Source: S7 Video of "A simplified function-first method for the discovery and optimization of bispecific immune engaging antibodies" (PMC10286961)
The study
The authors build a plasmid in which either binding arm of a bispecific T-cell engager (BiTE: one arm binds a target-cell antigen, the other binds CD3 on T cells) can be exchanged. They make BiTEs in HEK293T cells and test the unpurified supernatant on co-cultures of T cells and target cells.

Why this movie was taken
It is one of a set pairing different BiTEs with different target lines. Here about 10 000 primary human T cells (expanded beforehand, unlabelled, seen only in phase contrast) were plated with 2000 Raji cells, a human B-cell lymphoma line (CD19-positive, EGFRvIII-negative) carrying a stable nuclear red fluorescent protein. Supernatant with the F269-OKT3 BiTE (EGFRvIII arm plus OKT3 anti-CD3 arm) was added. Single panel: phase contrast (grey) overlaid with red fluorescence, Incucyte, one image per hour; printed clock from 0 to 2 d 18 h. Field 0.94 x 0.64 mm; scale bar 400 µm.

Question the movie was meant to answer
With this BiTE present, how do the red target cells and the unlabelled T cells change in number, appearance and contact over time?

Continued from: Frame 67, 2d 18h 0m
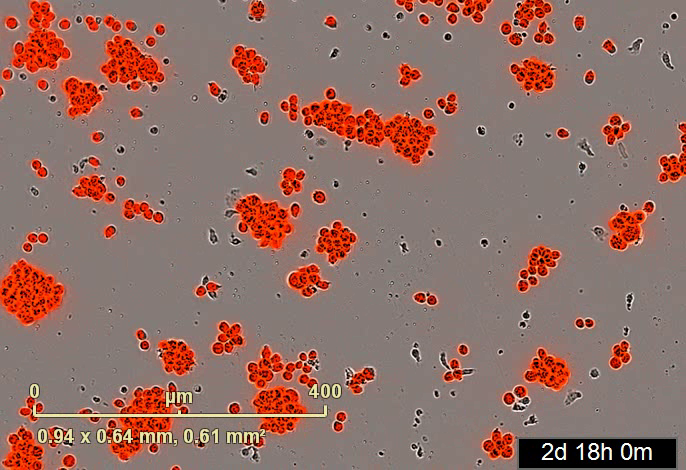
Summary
A BiTE normally bridges CD3 on a T cell to an antigen on its target, clustering CD3 enough to trigger killing. Raji cells lack EGFRvIII, so F269-OKT3 should bind only the T cell. The roughly fifty Raji cells at 0 h behave as if no effective bridge forms. Many have divided by 9 h, some pairs have become fours by 18 h, about 13 h after the previous division, and small clones fill the field by 1d 12h. Evenly bright, swollen cells replaced by pairs, as at 2d 11h–12h, mark continuing mitosis. By 2d 18h there are several hundred, and the reporter-covered area has grown about fourteen-fold.

T cells touch, ring and leave Raji cells, and several contacted targets divide with T cells attached, so contact alone does not commit them to lysis. One Raji cell probably dies near a T cell at 1d 16h, leaving dense bodies and specks. Clones stay together through apparently weak adhesion, then merge, split and exchange cells, making clump size a poor measure of division. Free T cells rise by about a third around 1d 0h–2h, then fall to roughly half their starting number, and never form large activation clusters.

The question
Red target cells increase strongly, from mostly singles and pairs at 0 h, through clones at 1d 12h, to large masses at 2d 13h and 2d 18h. Nuclei stay bright, with no widespread fragmentation. Unlabelled T cells remain small, round or elongated; their brief rise is not sustained. Contacts are frequent but often reversible, and T-cell-contacted Raji divide by 1d 1h below the central clump, by about 1d 6h near the right edge and at 1d 19h at lower right.

The movie clearly answers the descriptive question for target growth and the absence of population-level killing. It answers only partly for T-cell number and contact, because T cells are unlabelled and can hide against clumps. In the study's companion movie, F269-OKT3 with EGFRvIII-bearing U87 cells leaves mostly rounded, fragmented targets within about a day, and T cells later cluster, so this BiTE can act when its antigen is present. With the matched CD19-OKT3 BiTE, Raji clumps become coated with spiky T cells, unlike here. Those Raji fields start with far fewer targets than this one, so growth cannot be compared directly, and without a no-BiTE control modest slowing remains possible.

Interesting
1. One lower-centre Raji keeps an undivided nucleus with T cells attached from about 4 h to 2d 13h, while its neighbours multiply. A dim, encircled nucleus upper left also stays single from 0 h to at least 1d 14h. Local restraint, alloreactivity or pre-existing arrest could explain them, but other ringed Raji divide. Confidence is high for the delay, low for its cause. A cell-cycle reporter plus T-cell calcium imaging, with and without T cells or MHC blockade, would test this.

2. Free T cells rise, then fall by the end. The rise could be residual division of expanded T cells or arrival in the field; the fall could be death, lack of cytokine support or collection on clumps. Confidence is high for the change in free cells, low for its cause. Labelled T cells, a viability dye, added IL-2 and a no-BiTE control would separate these.

3. Flat, granular or elongated reporter-negative bodies come and go, and several are present at 2d 18h. They could be dying T cells, remnants or myeloid contaminants that scavenge debris. Confidence in their identity is low. CD3, CD14 and annexin V staining could identify them.

